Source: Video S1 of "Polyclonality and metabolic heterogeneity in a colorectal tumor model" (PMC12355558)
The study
The authors use heat-shock to induce clones in the adult fly midgut that lack both Apc homologues and express RasV12 (driven by esg-gal4), and study the metabolism, clonal origin and motility of the tumor cells.

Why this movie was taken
It is the control (no RNAi) for a test of a cell-motility gene. Explanted digestive tracts (caption: adults three days past eclosion; tumor age unclear) lie side by side in low-melting agar in culture medium at 25°C. The flybow cassette randomly marks clones: GFP green, mCherry red, mTurquoise2 blue, mCitrine yellow (colour code as given for another figure). Bacteria in the gut lumen can autofluoresce. Single panel, a mosaic of 20 fields with 5-7 z-planes; one image per 22 min (methods say 20 min), 41 frames, so roughly 14-15 h. No scale bar or clock.

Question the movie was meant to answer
Do labelled tumor cells change position in the explanted gut overnight, and if so, how?

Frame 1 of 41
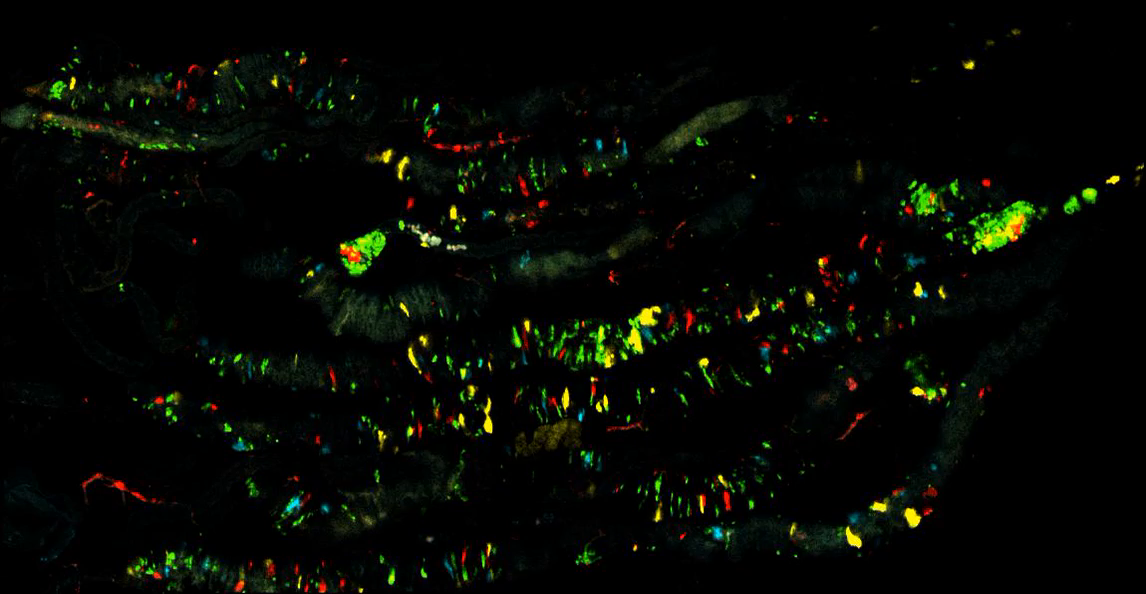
The fly midgut is a tube of epithelium wrapped in visceral muscle. Intestinal stem cells at its base normally divide to make enteroblasts, which become absorptive enterocytes, and secretory enteroendocrine cells. The esg-gal4 driver acts in stem cells and enteroblasts. In the induced clones, losing both Apc homologues releases Wnt signalling, while RasV12 adds a constant growth signal; known work shows that this combination produces tumors. The film asks whether such cells can leave their place. Explanted guts can still contract and drift, so real migration must show as movement relative to neighbouring cells.

At the start, labelled cells are distributed along several guts, mostly singly or in small groups. Many are narrow and lie across the gut axis, perhaps following tissue folds or circular muscle. A few compact masses probably represent established tumors. Two are mainly GFP-positive with patches carrying mCherry or mCitrine, so cells of different labels already sit together. That fits a multi-clonal origin, but GFP is the default marker in standard flybow, so a shared GFP label need not mean shared ancestry. Diffuse, faint signal inside the tubes is probably luminal autofluorescence. Long mCherry-positive strands are of uncertain identity. One frame cannot tell which cells are motile.

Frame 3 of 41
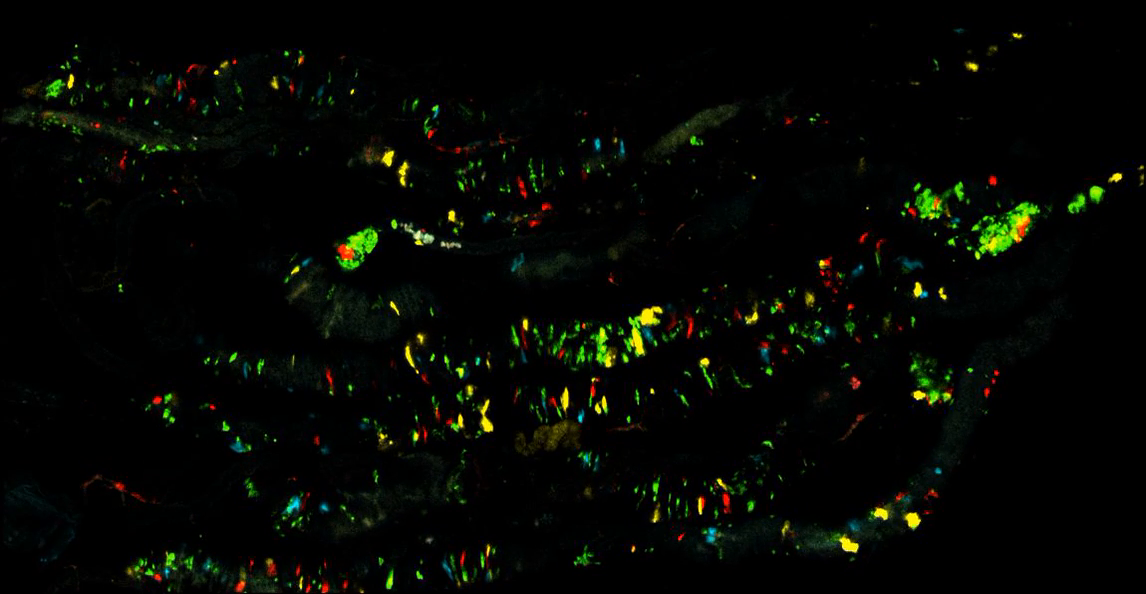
Over roughly 45 minutes, the labelled cells mostly stay in place within the epithelium while the explanted guts shift slightly, each by its own amount. The compact GFP-positive mass with the mCherry patch moves a little, but the small cells beside it and the mCitrine-positive cell in the neighbouring gut fold shift about as far in the same direction. Tissue settling or muscle contraction therefore explains this better than migration.

Within that mass, the mCherry-positive patch goes from several fragments to one rounder group, and the mass looks narrower. Its cells may be rearranging or compacting, or the mass may have tilted so that different cells lie in the imaged planes. The narrow cells across the gut axis keep their spacing and order, so there is no sign yet of cells moving past one another.

The long mCherry-positive strands fade without their neighbours relocating, probably by leaving focus or bleaching; this does not show cell loss.

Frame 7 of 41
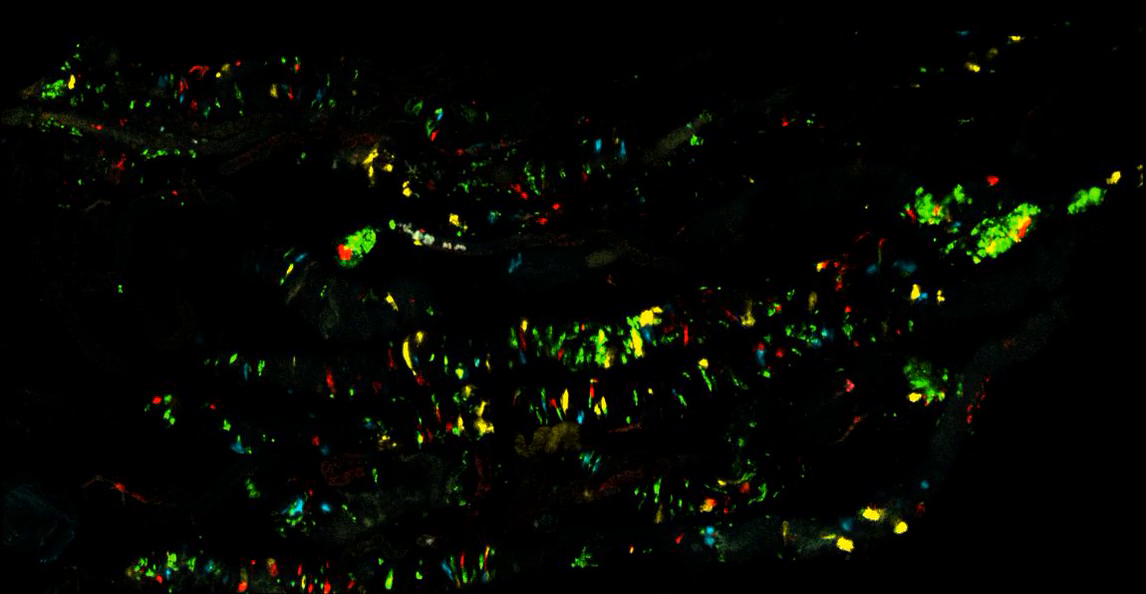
The explanted guts are still moving as tissue, and this accounts for the clearest displacements over this hour and a half. Along the outer gut, the large mCitrine-positive cells, an mTurquoise2-positive cell, a GFP-positive cell and a row of mCherry-positive cells all move the same way along the tube, keeping their order, although not all by the same distance. Visceral muscle shortening or relaxation would do this by carrying the epithelium along. In the neighbouring gut, the narrow crosswise cells lose their parallel alignment step by step and some now lie obliquely or in arcs, probably because the wall folds or twists. In an upper gut, part of the crosswise GFP-positive row does the same, its narrow cells tilting or breaking into shorter pieces; there, cell rounding or damage in culture is also possible.

Near the far end of the large tumors, two separate GFP-positive groups become continuous while their outer limits and an mCitrine-positive neighbour barely move. Cells may have spread into the gap, or others entered the imaged planes; this is a candidate for local movement, not proof.

The mass with the rounded mCherry-positive patch is now stable, so its earlier change does not look like the start of continuous rearrangement.

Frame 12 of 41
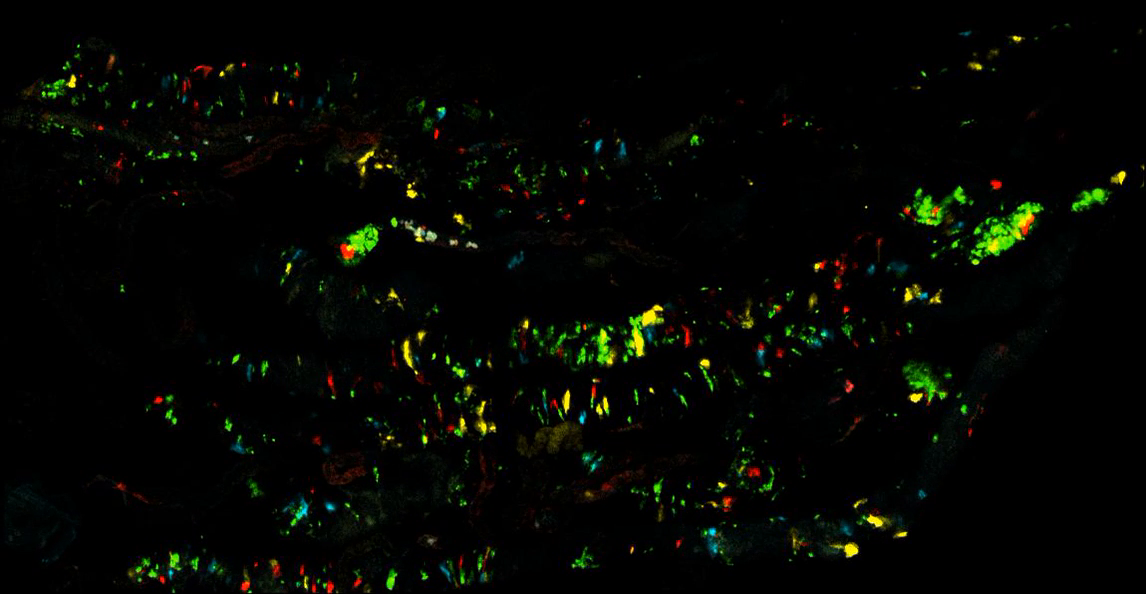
Muscle-driven or passive gut movement still carries most cells over these nearly two hours. On the outer gut, mCherry-positive and small GFP-positive cells slide stepwise along the tube toward its bend, while the large mCitrine-positive cells shift less, mainly outward. Such uneven displacement suggests that the wall bows or shortens locally. In the next gut, an mCherry-positive cell and its GFP-positive neighbours, now curved around it, change position as a group, consistent with continued folding.

A better candidate for active cell behaviour is the mCitrine-positive pair flanking an mTurquoise2-positive cell, below the large tumors. Both become more irregular, and the narrow cell broadens toward its partner, while nearby cells drift only slightly. Actin-based protrusion could do this, though tilt could also expose more of each cell; neither cell has passed a neighbour. In the gut fold beside the smaller tumor, another mCitrine-positive cell changes from a rod into a branched outline with a separate fragment, so such shape changes are not confined to one place.

The GFP-positive group that joined earlier does not spread further; it shifts slightly with its mCitrine-positive neighbour, weakening the case for migration there. The large tumors stay compact, with no visible dispersal.

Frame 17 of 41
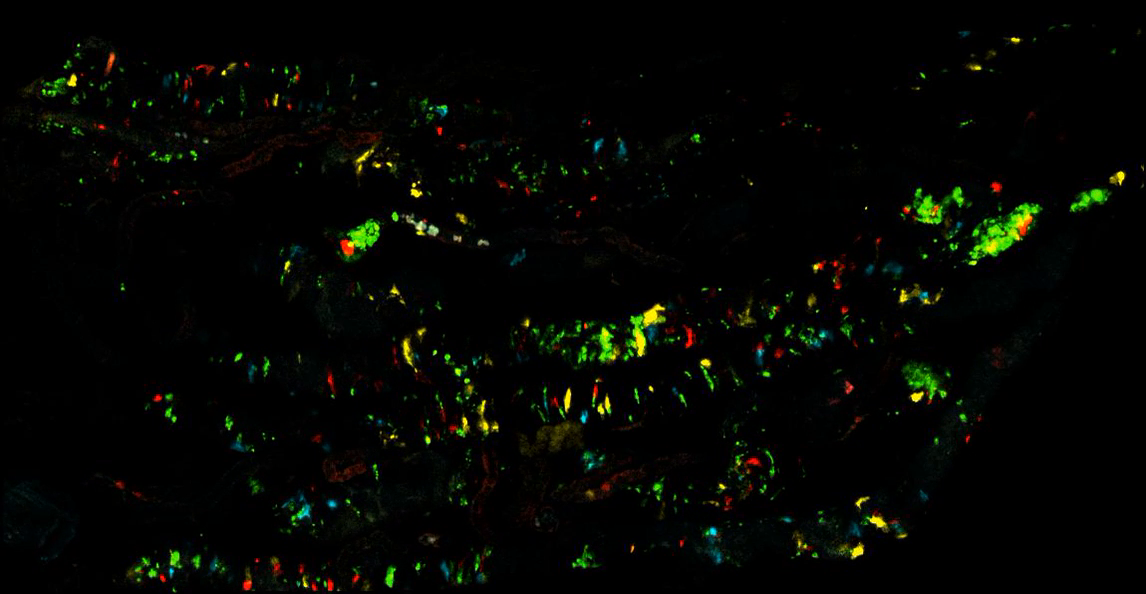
Most tumor cells hold their places over these nearly two hours, but one GFP-positive cell does not. In the central gut, near its large curved mCitrine-positive cell, a small rounded cell, probably one that had been touching a larger GFP-positive neighbour, first lies apart from it and then travels past it to the opposite side. It covers about three of its own diameters in roughly 90 minutes while the neighbour and other adjacent cells shift far less, so drift of the wall cannot explain it. It stays round with no visible leading process, so a loose or shed cell carried passively is as likely as active migration.

Elsewhere the gut wall moves less than before, most clearly around the outer gut's mCitrine-positive cells and the folded loop beside it. The narrow cells of the row below the central gut keep their order and the large tumors stay compact, so adhesion probably still holds most cells. In the central gut's GFP-positive cluster, however, the narrow cells start to lose their crosswise alignment, and an mCherry-positive cell beside the large mCitrine-positive cells becomes brighter and more curved late on.

The mCitrine-positive pair flanking the mTurquoise2-positive cell keeps remodelling: one cell becomes flatter and longer, its partner presents a smaller area, and neither passes the other. Protrusion and retraction or tilt could explain this.

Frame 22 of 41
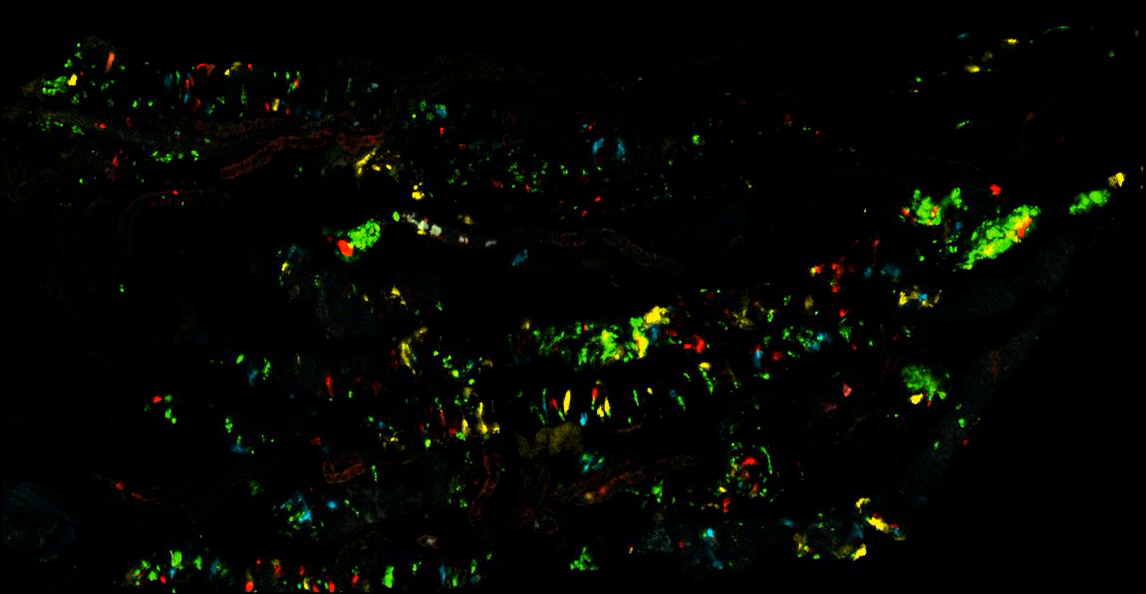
One mCherry-positive cell in the central gut, beside the large mCitrine-positive cells, is changing shape and starting to move. It goes from an upright arc to an angular, forked form, and then its body shifts by about a cell width away from the mCitrine-positive cells while one end stays in place as a short foot. The foot therefore looks more like a rear that remains attached than a protrusion pushed out. The mCitrine-positive cells barely move, so bulk drift of the gut is a poor explanation. A small GFP-positive body touching the cell's far side, however, travels the same way and even farther, so either the two move together or a local strip of wall is bending. Arp2/3-driven branched actin and myosin contraction could move such a cell, but neither is imaged, and it has not passed a labelled cell other than, perhaps, this small body.

The mCitrine-positive pair flanking the mTurquoise2-positive cell becomes patchier and less stretched, so its remodelling fluctuates rather than progressing into travel. In the folded loop, more mCherry-positive material appears inside the GFP-positive arc, probably through continued folding. At the inner end of the elongated large tumor, the last cells join into a tapered tail, but none separates, and the tumors show no visible dispersal.

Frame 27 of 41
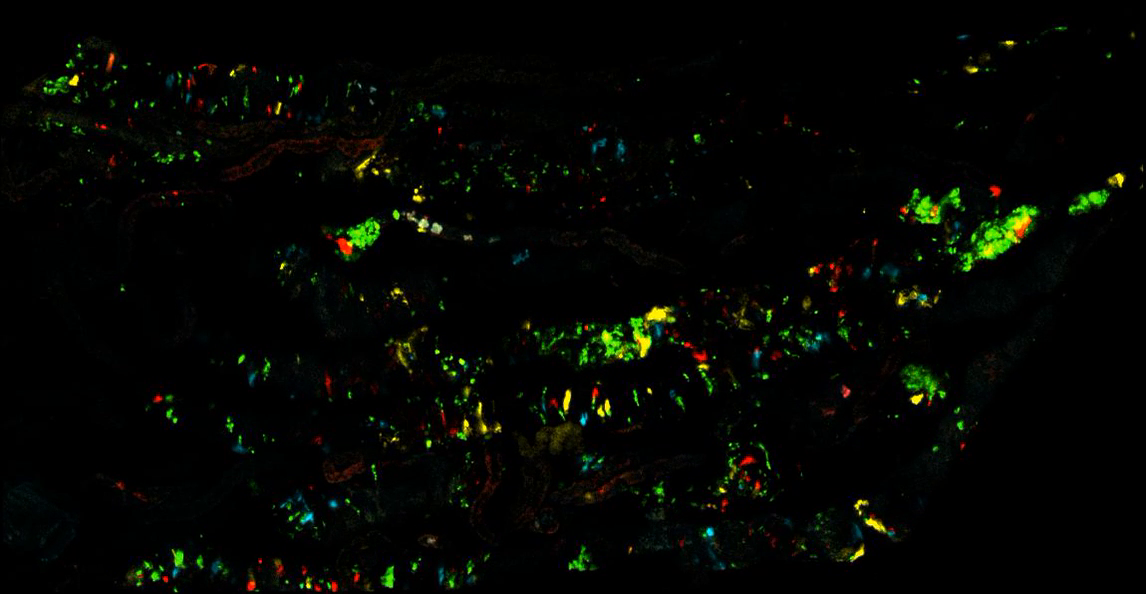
The mCherry-positive cell beside the large mCitrine-positive cells completes most of its move. Its bright body goes toward a small mCitrine-positive cell at the edge of the neighbouring crosswise row, mostly in the first hour or so, then slows. The foot stays where it was and is now joined to the body by a thin, broken trail, as an attached rear would be if myosin pulled the body forward. Both sets of mCitrine-positive neighbours hold nearly still, so drift of the whole gut cannot explain this. The small GFP-positive body keeps travelling alongside, though, and a fainter mCherry-positive cell behind creeps the same way, so local bending or stretching of the wall remains a serious alternative to single-cell migration.

In the same gut, the GFP-positive cells nearest the large mCitrine-positive cells run together into a larger continuous patch while those farther along fade; they may be aggregating, or the wall may be turning. At the smaller GFP-positive tumor, an mCherry-positive spot just outside the mCherry-positive patch brightens and becomes linked to it by a thin bridge, either a process from the tumor or a neighbour entering focus.

On the outer gut, an mCitrine-positive group fades without visibly travelling, probably through tilt. No cell leaves a large tumor and most single cells hold their places.

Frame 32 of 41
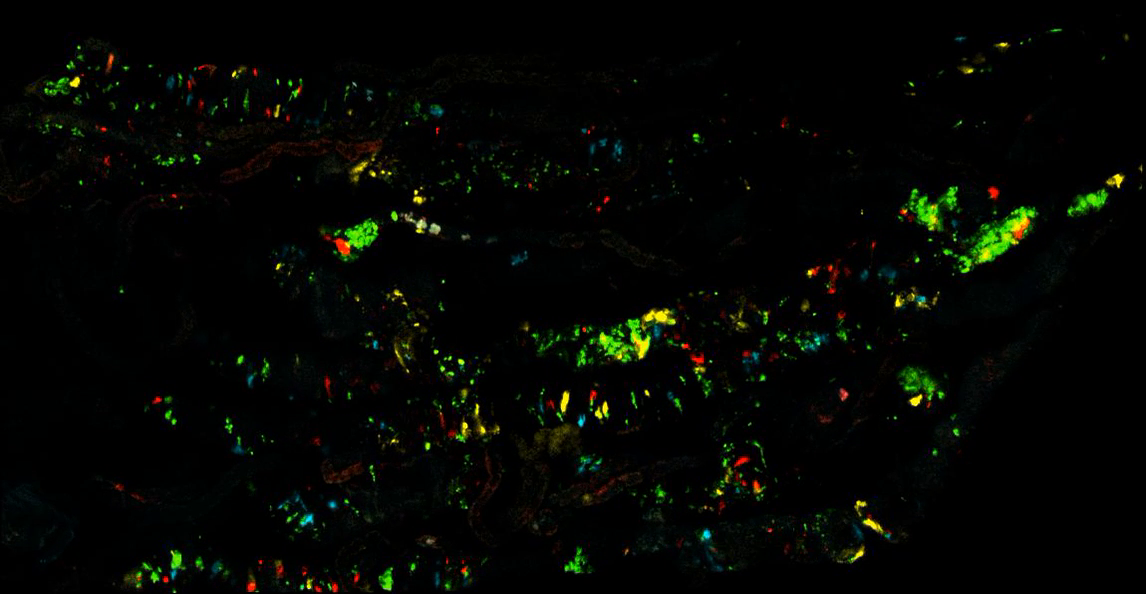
Most tumor cells remain anchored over these nearly two hours. The mCherry-positive cell that had been moving has largely stalled against the small mCitrine-positive cell, with the thin trail still pointing back. The two now shift slightly together with the small GFP-positive body beside them, as cells carried by one piece of wall would, while the narrow GFP-positive cell below breaks into spots. The earlier movement was therefore a short burst; adhesion or crowding may now hold the cell.

On the gut beyond the smaller GFP-positive tumor with the mCitrine-positive neighbour, two adjacent GFP-positive cells slide the same way by nearly the same distance, and a third farther along moves somewhat less, so they draw closer. A nearby mCherry-positive cell fades without travelling far. Sliding and tilting of the wall explain this better than migration.

In the folded loop, mCherry-positive cells change outline while parts of the surrounding GFP-positive arc dim, as continued folding would produce. The crosswise cells keep their order. The two-lobed large tumor holds its shape until the last interval or so, when its inner edge, with a patch also carrying mCherry, begins to push out toward the elongated tumor beside it. No cell is seen to detach.

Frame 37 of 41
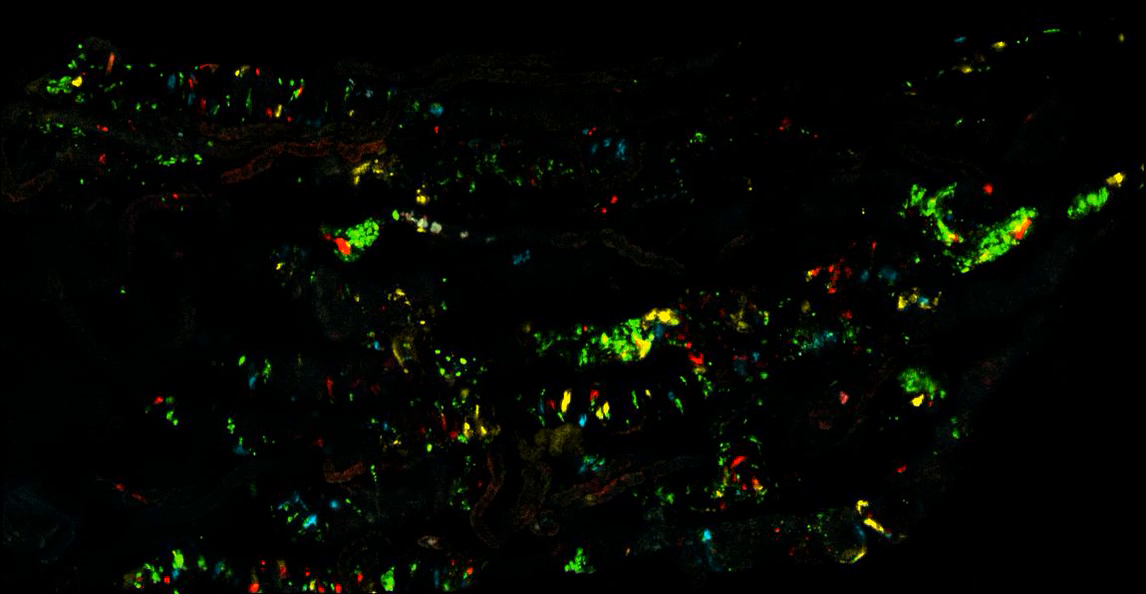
The two-lobed GFP-positive tumor is now changing shape as a whole. Over nearly two hours this broad mass narrows into a curved band, and its inner end, led by the patch that also carries mCherry, advances by roughly three cell widths toward the adjacent elongated tumor, stepwise but always in the same direction. Collective spreading of adherent cells could do this. However, the band thins as it lengthens and no single cell detaches and travels. At the same time the elongated tumor, without moving much, loses about a sixth of its visible area, mostly on the facing side, and an mCherry-positive cell between their outer ends shifts and shrinks by more than a third. Such shared thinning suggests that the gut wall is bending or rotating, turning both tumors out of the imaged planes, which is at least as likely as active spreading.

Farther along the outer gut, an mCherry-positive object appears within one interval and then creeps by about a cell width, while one of the GFP-positive cells nearby fades. Its sudden appearance probably reflects wall tilt rather than arrival by migration. The crosswise cells and the smaller tumor hold their arrangement, so dispersal is still not visible.

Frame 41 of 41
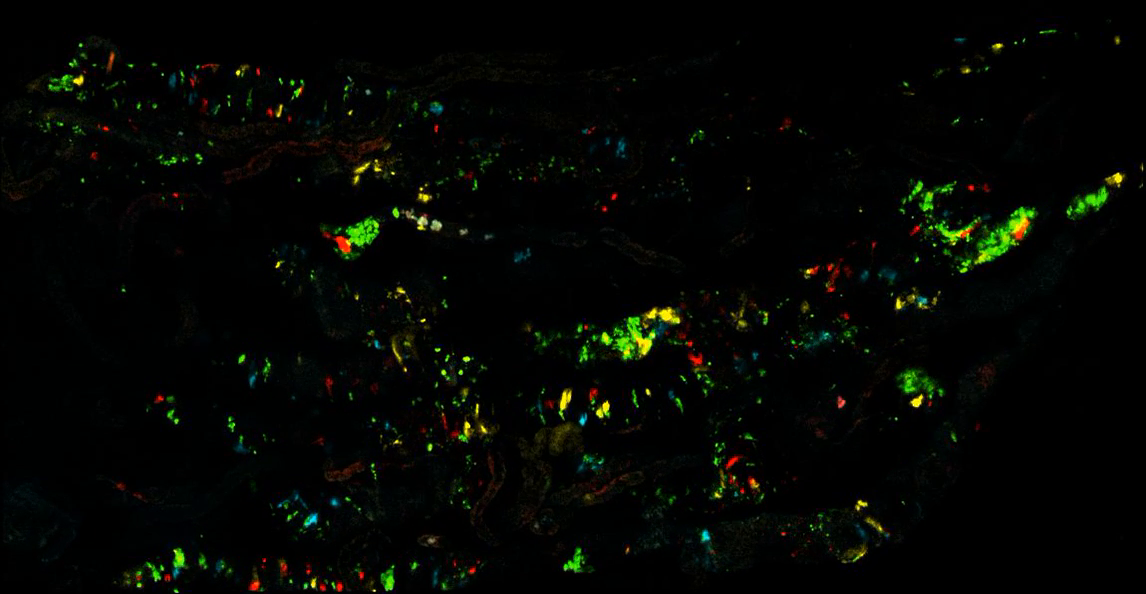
One mCherry-positive object on the outer gut is now displaced past a neighbour, the second exchange of order in the film after the rounded GFP-positive cell of the central gut. It creeps, then jumps several cell widths along the gut in one interval, reaching a nearly stationary GFP-positive cell, before continuing beyond it and fading. Uniform drift cannot explain this, but the jump may be fast for crawling within an epithelium, and it ends close to where another mCherry-positive cell faded from view earlier. A shed cell carried in the lumen, or different cells entering focus, remains as likely as migration.

The changing GFP-positive tumor loosens into a broken arc, its inner end turning to run alongside the elongated tumor. Its mCherry-positive patch lengthens and more mCherry-positive material appears around it, which could mean collective rearrangement or continued wall rotation. The mCherry-positive cell that had been shrinking between the tumors' outer ends elongates and resolves into two smaller bodies that move apart within about an hour. It may have divided or broken up, or rotation may have revealed two cells; no nuclear marker tells these apart.

The crosswise cells and the smaller tumor hold their order. Overnight, then, displacement is rare, brief and local, most tumor cells stay anchored, and this control alone cannot tell whether Arpc2 is needed.

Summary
The adult fly midgut is renewed by stem cells held in an epithelium that visceral muscle surrounds and moves. Here, labelled clones lacking both Apc homologues and expressing RasV12 form scattered cells and compact, sometimes mixed-label tumors. During the first 4 h, the gut walls shift, twist and fold, carrying cells along as groups; in an upper gut and a folded loop, crosswise cells lose their alignment. Wall movement then lessens, though it never stops. At about 4.5-6 h, a small rounded GFP-positive cell in the central gut passes a larger neighbour and stops. From about 6.5 to 10 h, an mCherry-positive cell in the same gut bends, forks and moves away from its mCitrine-positive neighbours, leaving an attached foot and thin trail; a small GFP-positive body travels with it. From about 11.5 h, one large two-lobed GFP-positive tumor becomes an arc that runs alongside the adjacent tumor by 14.7 h, through collective rearrangement or wall rotation. Late on, an mCherry-positive object on the outer gut passes a GFP-positive cell, and an mCherry-positive cell between the large tumors resolves into two bodies. Most other tumor cells stay near their original neighbours.

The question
The movie answers partly. Labelled cells do change position overnight, but the largest early shifts are shared by neighbours and fit gut movement (frames 1-12). The clearest exchange of order is the rounded GFP-positive cell (frames 13-17), whose neighbours hold nearly still; its round shape leaves passive carriage open. The central mCherry-positive cell (frames 19-28) moves like a contracting cell with an attached rear, but its co-moving companion means that local bending of the wall is not excluded. The late outer-gut object (frames 38-41) may be luminal transport or different cells entering focus. The tumor's change into an arc (frames 32-41) is ambiguous, because the tumor beside it thins at the same time. In other work, midgut stem cells are largely immotile unless the gut is damaged, when they move by actin protrusions that need the Arp2/3 complex (PMC8660829), and Apc-Ras tumors stay confined to the gut unless Snail is added (PMC6534551). Mostly anchored cells with rare local movement fit this. No actin or myosin is imaged, no clear dispersal from a large tumor is seen, and Arpc2's role needs the matching film.

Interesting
1. In the central gut, narrow, separate GFP-positive cells lose their crosswise alignment by about frame 17 and form a more continuous patch beside the mCitrine-positive cells by frame 27, while cells farther along fade steadily. Tumor cells may be aggregating, or the wall may be shortening or turning. Moderate confidence in the change, low in its cause. Track nuclei in full z-stacks with a membrane marker, and perturb E-cadherin.

2. In an upper gut, crosswise narrow cells become mostly small, scattered spots, largely between frames 3 and 13. They may be rounding or dying in culture, or the wall may have turned, which would also affect how motility is judged. Low to moderate confidence. Add a caspase reporter and a death dye, and image wild-type guts alongside.

3. Winding tubes gain faint mCherry-channel signal between about frames 5 and 22 and keep it. They are probably Malpighian tubules, with autofluorescence or settling into focus more likely than new expression. Low confidence. Image guts without flybow, take emission spectra and stain for tubule markers.

